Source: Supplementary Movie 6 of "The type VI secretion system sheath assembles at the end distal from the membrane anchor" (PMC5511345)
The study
The T6SS uses a long contractile sheath, attached to the cell envelope through a baseplate, to deliver proteins into target cells. The authors study sheath assembly and length in Vibrio cholerae spheroplasts, large round cells formed by treatment with ampicillin (500 µg/ml, 40 min).

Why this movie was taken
It is the photobleaching experiment. Cells are ΔvgrG1/ΔvasX, a strain chosen so that single sheaths can be followed, and spheroplasts are large enough to bleach only part of a sheath. The single grey channel shows VipA-msfGFP, a fluorescently tagged sheath subunit, present both in sheaths and free in the cytosol. Widefield imaging, one frame every 2 s for about 2 min; after 30 s a 488 nm laser is passed along a line across the field to bleach GFP. Ten example series play one after another, with the series number at top right (1 to 10) and the clock at top left restarting at 0 s each time. Field of view 5 x 5 µm.

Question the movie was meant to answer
Where along a sheath are new subunits added, as judged from the position and brightness of its bleached section over time?

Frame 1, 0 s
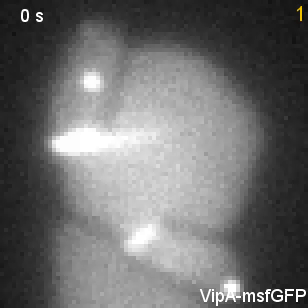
The Vibrio cholerae spheroplast is holding a large pool of free VipA-msfGFP alongside VipA already built into polymer. The free pool gives the even cytosolic haze, and the polymer gives the much brighter structures. In the T6SS, a membrane complex and baseplate anchor at the envelope, and VipA/VipB subunits polymerise into an extended sheath around an inner Hcp tube. Contraction then drives the tube and its tip outward, and ClpV normally recycles the contracted sheath. Ampicillin blocks cell-wall synthesis, so the cell has swollen to roughly 3 µm across, leaving room for long sheaths.

Here a streak runs inward from one side of the spheroplast for nearly 2 µm, intense near the envelope and fainter toward the interior. The faint part is probably an extended sheath, perhaps leaving focus; the intense part may be contracted or overlapping sheath. The compact foci nearby could be short, contracted or end-on sheaths. One frame cannot show which structures are growing.

Nothing has been bleached yet. The coming bleach will mark existing subunits: growth at the distal end should leave the mark at a fixed distance from the baseplate, growth at the baseplate should push it inward, and insertion or exchange along the sheath should refill or spread it.

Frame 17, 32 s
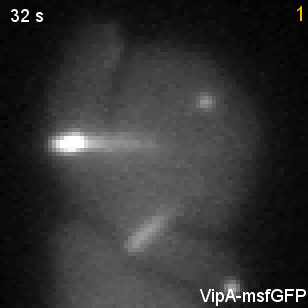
The spheroplast was extending a sheath until the bleach. The short bright structure on its lower envelope, earlier only a candidate contracted or end-on sheath, proves to be an assembling one. Its envelope end, presumably the baseplate, stays put while the inner end advances steadily, from about 0.65 to 1.5 µm in 24 s, or roughly 35 nm/s. This outline alone fits subunit addition at either end.

By 32 s the laser has marked it: the envelope-proximal section still holds VipA-msfGFP signal, while the inner section has nearly faded. Contraction is unlikely, since the remaining segment has not thickened or brightened. The cytosolic haze dims throughout the cell, as expected if free VipA diffuses across the bleach line, so newly added subunits will be dim but not dark.

The large streak's intense part hardly changes, but its faint inner part reaches further, from about 1.8 to 2.5 µm by 20 s, then weakens again. It may be a second assembling sheath slightly out of focus, or one tilting through focus. A focus appears near the opposite envelope at 24–28 s, perhaps a new sheath or one entering focus. The bright focus in the narrow neighbour has largely gone by 8 s, through ClpV disassembly or movement out of focus.

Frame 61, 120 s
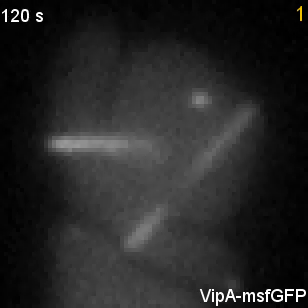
The spheroplast's lower sheath kept growing by adding VipA at its distal end, away from the presumed baseplate. The unbleached proximal section stays at the envelope at about 0.85 µm long, so addition at the baseplate did not push it inward. Beyond it the bleached section persists as a gap, and a new fluorescent segment appears past the gap and lengthens. This segment is dimmer than the old polymer, as expected from a partly bleached free pool. The unfilled gap argues against subunit exchange or insertion along the sheath.

Growth continued at roughly 30–40 nm/s until about 76 s, when the sheath spanned the cell at about 3.1 µm. It then stalled on reaching the opposite envelope, probably because it was blocked there.

The large streak's intense part leaves the envelope abruptly: between 68 and 72 s it shifts about 0.4 µm inward, uncovering a dimmer rod that still reaches the envelope. It then drifts further inward and fades by 104 s, when small pieces splay off. Probably a contracted sheath overlapping an extended one slipped free of the envelope and was disassembled by ClpV. The focus near the opposite envelope never lengthened, weakening the new-sheath idea.

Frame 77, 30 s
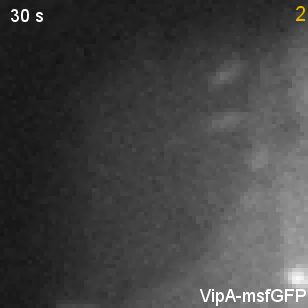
This is a new spheroplast, and it starts a sheath during the pre-bleach period. A small focus appears by 14 s at the envelope facing the brighter neighbouring cell, and by 22 s it is a rod of about 0.8 µm. Its envelope end stays put, presumably on a baseplate, while the other end reaches into the cytosol. As before, that fits addition at either end.

By 30 s the free VipA-msfGFP haze has dropped sharply, so the bleach has hit. The rod's visible length is now only about 0.5 µm, with its inner tip missing. The tip is probably bleached rather than lost, since the rest has neither thickened nor brightened. The surviving envelope-side section is the mark to follow.

A separate short sheath deeper in the cell faded between 6 and 22 s, before the bleach, which suggests ClpV disassembly after contraction, though drifting out of focus is possible. The short sheath near the upper envelope barely changes in length, so it is not visibly growing.

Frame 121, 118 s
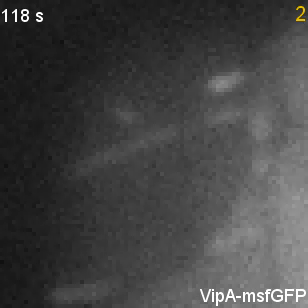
The spheroplast again lengthens its sheath from the end away from the presumed baseplate. By 34 s a dim spot has appeared in line with the surviving rod, beyond a gap of about 0.4–0.5 µm, and by 46 s it is a clear segment. The tip advances at roughly 40 nm/s, and by 62 s the sheath is about 2.8 µm long. Meanwhile the proximal segment stays about 0.6 µm long next to the envelope and the gap keeps its position, so VipA was not added at the base. The collinear segment also confirms that the missing tip was bleached, not lost.

From 62 to 118 s the sheath hardly lengthens, probably because its tip has met the far envelope. It stays extended, and the gap does not refill, so subunits do not visibly exchange along the lattice.

The short upper sheath stays short and becomes brighter and more compact, turning by 118 s; it may be contracted, though refocusing could contribute. A new focus appears beside the long sheath at 106–110 s, too late to show whether it grows. In the neighbouring cell, the intense focus fades after about 66 s, through disassembly or movement out of view, and a faint elongated patch near its envelope may be a new sheath.

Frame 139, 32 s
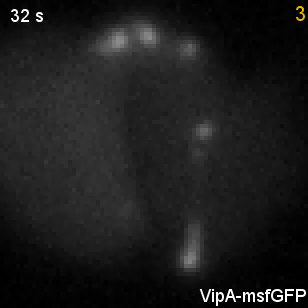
Another spheroplast repeats the assembly sequence before the bleach. Its sheath stays fixed at the lower envelope, presumably on a baseplate, while the inner end advances steadily from about 0.75 to 1.75 µm between 4 and 28 s. That is roughly 40 nm/s, similar to the earlier sheaths, and still fits VipA addition at either end.

By 32 s, bleaching has left about 0.8 µm of VipA-msfGFP polymer at the envelope, itself dimmed and fading inward. Beyond a nearly dark stretch of about 0.9 µm, a faint spot lies in line with the sheath, close to where continued growth would have put its tip. It could be newly added subunits or an incompletely bleached tip; whether it lengthens should tell.

Free VipA dims in both adjoining cells. The mid-cell focus, stationary and compact throughout, dims sharply too, so it was probably a contracted or end-on sheath caught by the laser. One upper-envelope focus brightens and elongates slightly by 28–32 s, perhaps a second sheath starting or tilting into view.

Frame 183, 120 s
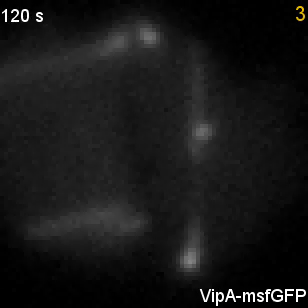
The spheroplast kept extending its lower sheath by adding VipA at the end away from the presumed baseplate. The faint in-line spot elongated, passed beside the mid-cell focus and neared the far envelope by about 60–76 s, at roughly 40–50 nm/s, so it was the growing tip. The proximal segment stays about 0.8 µm long at the envelope, and the dark section of about 0.9 µm neither moves nor refills. This again argues against basal addition and subunit exchange. The sheath then holds at about 3.5 µm, probably blocked at the envelope.

The adjoining cell assembles two sheaths of its own. The elongating upper-envelope focus belongs to it: its bright older part stays at the envelope while a dimmer extension runs across that cell and leaves the field by 76 s. A second, dim sheath of about 2 µm, perhaps two overlapping, grows from a focus near the shared boundary between about 36 and 76 s. The cytosolic haze falls, consistent with polymerisation drawing down free VipA, though imaging also bleaches it.

Where the long sheath arrives, an envelope focus brightens at 56–64 s, shifts sideways by 72 s and has nearly vanished by 104 s, perhaps pushed aside, disassembled by ClpV, or both.

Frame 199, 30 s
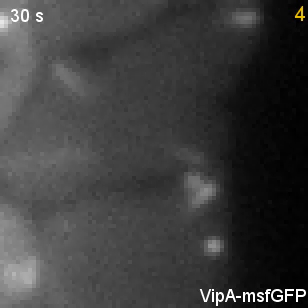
This spheroplast already holds a finished, extended sheath, unlike the previous three, which were still building theirs at the bleach. The polymer runs about 2.8 µm from one envelope to the opposite one and keeps that length from 2 to 26 s, neither growing nor contracting, as expected if elongation stops at the far membrane. Since its assembly was not seen, I cannot tell which end carries the baseplate.

By 30 s the laser has erased the middle, leaving about 0.8 µm of VipA-msfGFP polymer at one envelope and a fainter 0.5 µm at the other, still collinear. Contraction would not leave two separated remnants in place, so the sheath is probably intact but dark between them. This makes it a good test of exchange: refilling of the gap would mean subunit turnover, while shifting remnants would suggest treadmilling.

Free VipA dims in the neighbouring cells too. A second, blurred sheath in the same cell enters from the edge of the field and seems to be assembling: its inner tip moves on by about 0.2–0.3 µm between 18 and 26 s, close to the rates of earlier sheaths. It also changes sharpness, so tilt through focus may add to this.

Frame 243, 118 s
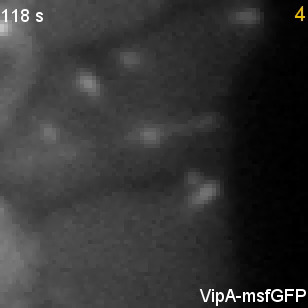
The spheroplast's full-length sheath stays extended until 86 s, then fires. Until then its two unbleached ends hold position and the dark middle does not refill, so neither treadmilling nor VipA exchange is visible. Between 86 and 90 s, one sampled interval, both ends jump toward each other, their separation falling from about 2.3 to 1.25 µm, and they become shorter and more compact. The dark stretch also roughly halves, so the whole polymer contracts, bleached subunits included. Both ends leave the envelope, so the sheath has probably detached from its baseplate. No clear disassembly follows by 118 s.

The same cell's second sheath keeps assembling. A dim in-line segment appears beyond a gap by 34–42 s and extends away from the older streak at roughly 45–50 nm/s, slowing near the far envelope by about 62–74 s. The gap and the older streak's inner end stay put, which again fits distal addition.

In the adjoining cell, a compact envelope focus fades by 78 s, probably through ClpV disassembly. Two new foci in the main cell by 118 s remain unidentified.

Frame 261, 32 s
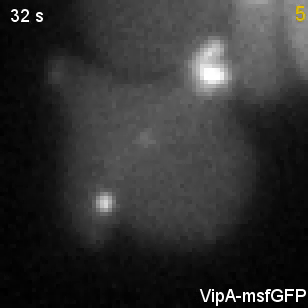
The spheroplast starts a new sheath before the bleach, next to a very bright VipA-msfGFP cluster where it meets its neighbours. A faint rod emerges there by 16 s, and its inner tip then advances into the cytosol at roughly 40–50 nm/s, matching earlier sheaths. The cluster hides the other end, so I am assuming, not seeing, that a baseplate holds it at that envelope.

By 32 s the laser has erased essentially all of the visible rod, leaving no distinct envelope-side mark. A faint spot remains about 0.3 µm beyond the tip's position at 24 s, where continued growth should have placed it. It is either a residual tip or newly added, partly bleached VipA; lengthening would support the latter. The free pool falls evenly through this cell and the one above, while an adjoining cell stays brighter, as expected if VipA diffuses freely within a cell but not between cells.

The compact focus near the opposite envelope never lengthens, so it is probably a contracted or end-on sheath.

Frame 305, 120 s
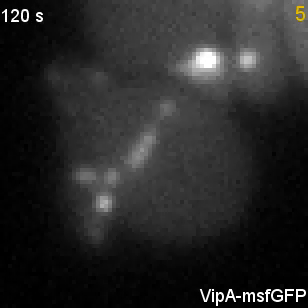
The spheroplast finishes its sheath by distal addition, then contracts it. The faint spot was newly added VipA at the growing tip: it becomes a dim, in-line segment of about 0.9 µm by 48 s. The segment's cluster-side end stays where the spot was, while its tip runs toward the opposite envelope at roughly 50–60 nm/s. The bleached stretch neither fills nor moves, so basal addition and exchange again look unlikely. Elongation then stalls until 100 s, probably because the tip has met the envelope or the foci there.

Between 100 and 104 s the distal segment shortens to about 0.6 µm and brightens, pulling back from the far envelope. An in-line spot appears on the cluster side, and the dark gap falls from roughly 1 to 0.5 µm. This spot is probably the unbleached basal end, previously hidden by the cluster and now freed from its baseplate. The change is complete within one sampled interval, and no clear disassembly follows.

The small focus left where the tip had been appeared by 40 s, just ahead of the arriving tip, so it is probably a separate short sheath. Two more foci appear in this cell, by 64 and 76 s, without elongating. The bright cluster rearranges repeatedly, probably several contracted sheaths shifting.

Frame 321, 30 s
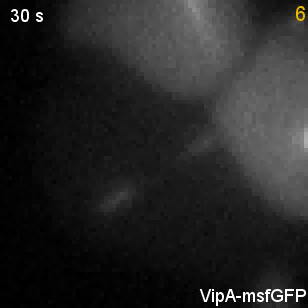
This new spheroplast is already building a long sheath when the series opens. The end at the envelope shared with the neighbouring cell stays put, presumably on a baseplate, while the inner end advances steadily, taking the polymer from about 1.3 µm at 6 s to 1.9 µm at 22 s. That is close to 40 nm/s, similar to the earlier sheaths.

By 30 s the bleach leaves two dim collinear VipA-msfGFP remnants: about 0.5 µm at the envelope and 0.6 µm at the inner end, separated by roughly 1 µm of nearly dark sheath. The inner segment is too long to be only 8 s of new growth, so part of it is probably older, incompletely bleached polymer. Its tip lies about 0.25 µm beyond its 22 s position, so growth apparently continued.

Free VipA nearly goes dark throughout this cell but stays bright in two adjoining cells, supporting separate cytosolic pools. Any new polymer should therefore be very dim.

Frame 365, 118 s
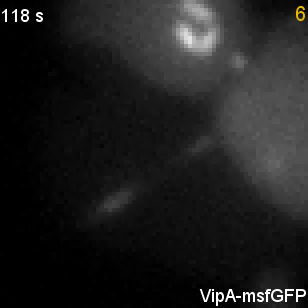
The spheroplast adds only a little more VipA, and again at the inner tip. A very dim extension of about 0.3 µm appears beyond the inner remnant by 46 s, then stalls, probably against the far envelope. The envelope-side remnant stays put and the dark section between them neither lengthens nor refills, arguing against basal addition and exchange, though such a dim free pool makes this a weak exchange test. The sheath stays extended, and its cell's cytosol does not recover VipA-msfGFP signal.

The upper neighbour's sheath changes far more. Its faint streak brightens after 74 s and becomes a straight, intense rod reaching the envelope by 102 s, probably swinging into focus. Between 106 and 110 s its envelope end pulls back about 0.4 µm and the rod becomes shorter and thicker, so it has probably contracted and come off that envelope. It kinks by 114 s and is a hooked, ring-like body about 0.6 µm wide by 118 s, leaving a small focus where its end had been. In the other neighbour, a compact focus drifts inward, shows as two spots at 106–110 s and nearly vanishes by 118 s, through ClpV disassembly or defocus.

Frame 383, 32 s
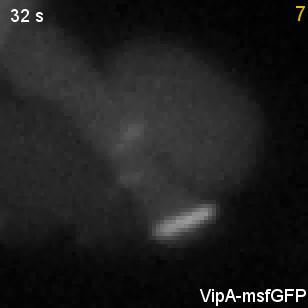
This cell is only partly converted to a spheroplast: ampicillin has probably let a bulge form from a rod whose narrow ends remain. Near one pole, a VipA-msfGFP sheath spans the narrow part and keeps its length of about 1 µm from 4 to 28 s. It is probably a finished, extended sheath stopped by the far envelope, much shorter than those crossing round cells, though a contracted sheath is not excluded.

Nearer the bulge, a compact body first changes shape and orientation, then lengthens into the bulge, its tip advancing about 0.2 µm between 24 and 28 s. It is probably a sheath starting to grow, perhaps overlapping an older, tumbling one. Its neighbour shortens in one step, from about 0.67 to 0.52 µm between 20 and 24 s, and then holds, which fits contraction or tilting better than gradual ClpV disassembly.

By 32 s the bleach has nearly erased both bodies, while the polar sheath is only partly dimmed along its whole length, so it carries no sharp internal mark. Free VipA falls alike in bulge and rod, supporting a continuous cytosol. A dim extension beyond either remnant would reveal growth.

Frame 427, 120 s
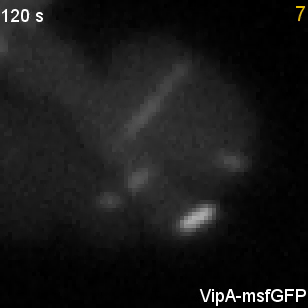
The spheroplast builds one sheath and contracts another. The bleached body near the bulge was an assembling sheath: its end near the junction with the rod stays put while its tip crosses the bulge at about 40 nm/s, reaching roughly 1.8 µm by 60 s. It then stalls, probably at the far envelope. The basal stretch stays faint behind a brighter extension, which fits distal VipA addition without refilling, although this bleach mark is weak.

The polar sheath holds its length through 84 s, then by 88 s has shortened from about 1 to 0.62 µm and nearly doubled in brightness, as expected when contraction packs VipA more densely. This confirms that it was extended. Only one end retracts, so the stationary end probably carries the baseplate. It remains contracted at 120 s, with no clear ClpV disassembly.

New foci appear beside the bleached neighbour by 56 s, at the bulge's far envelope by 84 s and in the adjoining cell by 96 s. They may be young, stalled or end-on sheaths; none clearly elongates.

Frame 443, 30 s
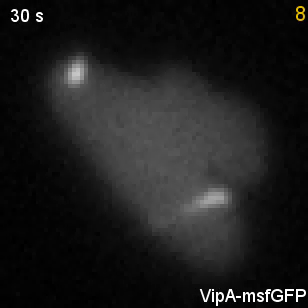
The spheroplast builds a sheath from the notch between two lobes of the swollen cell. The compact VipA-msfGFP body there at 2 s lies nearly along the envelope. It points inward by 10 s, so it may be a young sheath swinging round, or an older one overlapping it. From then the rod grows from about 0.6 to 1.2 µm by 26 s, close to 40 nm/s. Its notch end stays put, presumably on a baseplate, while the tip nears the opposite envelope.

By 30 s the laser leaves a dimmed segment of about 0.5 µm at the notch, with a fainter tail fading inward. The missing inner part is probably bleached rather than contracted. A barely brighter patch near the expected tip could be new polymer, but little room remains for growth. Free VipA falls alike in all lobes, suggesting one continuous cytosol.

A focus at the narrow end brightens by 10 s but never lengthens, perhaps an end-on or short sheath, or one entering focus.

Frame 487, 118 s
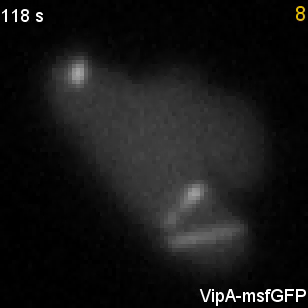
The spheroplast finishes one sheath, builds a second, then contracts the first. The faint patch near the expected tip becomes a distinct in-line spot by 34 s, about 1.3 µm from the notch end. It is probably a little new distal VipA, halted by the far envelope, though an incompletely bleached tip remains possible. Until 106 s the notch remnant stays put and the faint middle does not visibly refill, again giving no sign of basal addition or exchange.

By 54 s a compact body appears at the envelope of the narrow lower lobe. It crosses the lobe at roughly 40 nm/s, reaching 1.1 µm by 74 s, then stalls near 1.3 µm. This sheath is fairly even and dimmer than the older remnant, as expected for polymer drawn wholly from the partly bleached pool.

Between 106 and 110 s the first sheath contracts: the distal spot jumps about 0.4 µm toward the notch while the notch end stays almost in place, as expected for contraction toward a baseplate. Only afterwards, by 114–118 s, does the notch end swing inward, so the sheath, now about 0.9 µm long, probably detached after firing. The narrow-end focus still never elongates.

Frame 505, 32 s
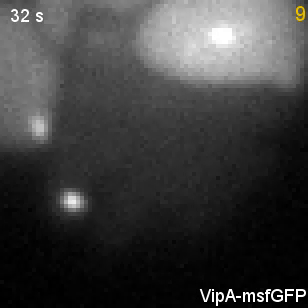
This spheroplast enters the bleach without a sheath visibly elongating as a clean rod. Its VipA-msfGFP signal is dominated by a crowded cluster near the upper neighbours, probably several contracted or overlapping sheaths. A separate focus below the cluster is gone by 8 s, while a broad, irregular patch spreads from the cluster toward its former position and keeps changing shape to 24 s. That could be a contracted sheath moving or being taken apart by ClpV, or a sheath tilting out of focus; the saturated signal hides which.

By 32 s the laser has erased the cluster and patch and left the free pool very dim throughout this large cell. The left neighbour dims less and the upper-right one stays brightest, again fitting separate cytosols. The compact focus on the lower-left envelope survives. It neither moved nor lengthened beforehand, so it may be a contracted, end-on or young sheath; a dim extension from it would reveal growth.

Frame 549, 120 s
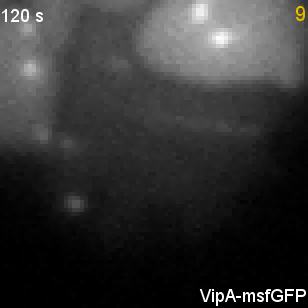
The large spheroplast assembles a sheath after the bleach, drawing on its nearly dark free pool. A faint patch at 48 s becomes a very dim streak by 64 s. The end facing the interior stays roughly put, while the other runs toward the far envelope at about 30–50 nm/s, then nearly stops after 76 s at about 1.8 µm. The stationary end lies well inside the cell, so an older bleached stretch probably links it to a baseplate, perhaps near the erased cluster. That would fit distal addition, but no surviving basal mark proves it.

The lower-left focus never grows an extension, so it was probably not a young sheath. Its gradual fading in place could be imaging bleaching, slow disassembly or both. A dim focus appears on the left envelope by 64 s but does not elongate.

In the left neighbour, a focus holds until 104 s, then largely vanishes by 120 s, probably through ClpV disassembly. The upper-right neighbour gains a bright focus by 104 s, perhaps an end-on or contracted sheath.

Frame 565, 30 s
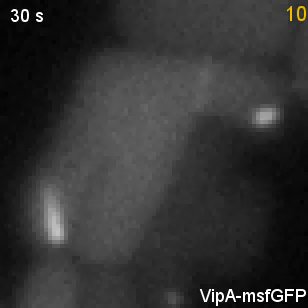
This last cell starts a new sheath shortly before the bleach. A VipA-msfGFP focus appears by 14 s at the upper envelope, near where the cell narrows into a side arm. By 22 s it is a rod of about 0.7 µm, implying roughly 50 nm/s. Its envelope end stays put, presumably on a baseplate, while the tip advances into the cell, roughly along its long axis, so ample room remains for growth.

By 30 s the laser has nearly erased this rod. A faint streak remains in its place, so the polymer is probably intact but dark, with no sharp basal mark.

The rod along the lower-left envelope keeps its length of about 1 µm and its position, so it is not visibly growing, and it survives the bleach partly dimmed. In the side arm, the brighter focus shifts about 0.4 µm and reorients, suggesting a detached, contracted sheath. Its small neighbour fades before the bleach, through ClpV disassembly or defocus. Free VipA dims more in the right neighbour than here, again fitting separate cytosols.

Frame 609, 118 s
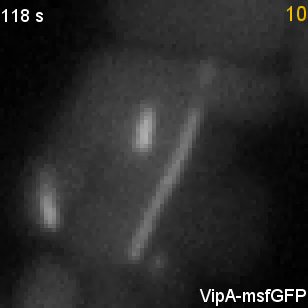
The spheroplast finishes its bleached sheath by distal addition, then builds and fires a second one. A fluorescent VipA-msfGFP segment lies beyond the faint basal stretch by 34–46 s, and its tip runs along the cell at about 30–40 nm/s, stopping at the far envelope by 102 s. The sheath is then about 3.3 µm long. The bleached section, about 0.7 µm, stays at the envelope without visibly refilling, so basal addition or subunit exchange again looks unlikely.

The second sheath starts by 62 s as a bright spot beside the first, at the corner with the side arm, and reaches about 1.1 µm by 86 s. Between 90 and 94 s it becomes a shorter, thicker rod free in the cytosol, later rotating: it has probably contracted and left its baseplate. Meanwhile the first sheath stays extended, so each fires independently.

The right neighbour runs its own cycle: a dim sheath appears from about 34 s, reaches roughly 0.8 µm by 58 s, and at 62 s is a short, brighter body that then shifts and turns, so it too has probably contracted and come free. The side-arm focus fades away by about 74 s, probably through ClpV disassembly, while the lower-left rod still does not grow.

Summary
The T6SS anchors a baseplate at the envelope, polymerises VipA/VipB into an extended sheath across the cytosol, then contracts it. ClpV normally recycles the contracted polymer. Before the bleach (0–30 s), sheaths in series 1–3, 5, 6, 8 and 10 lengthened at roughly 35–50 nm/s, with one end fixed at the envelope, presumably on a baseplate (hidden in series 5); one in series 7 was just starting. Bleaching at about 30 s darkened part of each sheath and dimmed the free VipA-msfGFP pool. Afterwards, dim new polymer appeared beyond the bleached stretch and usually stalled near the far envelope, by about 60–76 s in series 1–3 and by 102 s in series 10, at about 2.8–3.5 µm. Series 4 showed a full-length sheath already holding its length, beside a second one still growing. Contraction took no more than one sampled interval of about 4 s in series 4 (86–90 s), 5 (100–104 s), 7 (84–88 s) and 8 (106–110 s); a second sheath in series 10 (90–94 s) and sheaths in neighbours in series 6 (106–110 s) and 10 (58–62 s) probably contracted too. Several compact foci faded, perhaps through ClpV disassembly or defocus.

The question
New subunits are added at the distal end, away from the presumed baseplate; the movie answers this clearly. In series 1–3, from 30–32 to about 76 s, the unbleached basal segment kept its length at the envelope, the dark section neither moved nor refilled, and dimmer polymer lengthened beyond it. Series 3 at 32 s shows the starting mark: basal segment, dark stretch and distal spot. Series 5 (32–48 s) and 10 (34–102 s) agree, with weaker or hidden basal marks, as does the second sheath in series 4. The full-length sheath in series 4 showed no visible exchange before contraction. Series 6–9 support it only partly. Baseplates are inferred, not labelled, and very slow exchange could escape detection.

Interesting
1. Sheaths stall at the far envelope yet stay extended for tens of seconds, so cell width may limit length and arrival alone may not trigger firing. In V. cholerae, membrane-localised TagA is reported to stop polymerisation at the far membrane and stabilise the extended sheath (PMC6745524); this movie does not label it. I am fairly confident of the stall, less that TagA rather than simple obstruction causes it in swollen cells. Bleaching spheroplasts lacking TagA, and comparing spheroplasts of different sizes, would test this.

2. Contraction shortens bleached and unbleached stretches together: the dark gap roughly halves in series 4 and 5. Lattice compaction may therefore be fairly uniform. Confidence is moderate, because focus and tilt affect length; each contraction is complete within one sampled interval, so much faster imaging with several bleach marks would be needed to show whether it travels as a wave.

3. Some contracted sheaths end up off the envelope at both ends (series 4, probably 5, 8 and 10), whereas the sheath in series 7 keeps one end in place. In series 8 the distal end retracts first, at 110 s, and the notch end leaves only by 114–118 s, so release may follow firing rather than cause it. Confidence is moderate for detachment, low for the order elsewhere and for the cause, which could be anchors weakened by wall loss. Co-imaging baseplate and membrane-complex markers in spheroplasts and intact rods would test it.

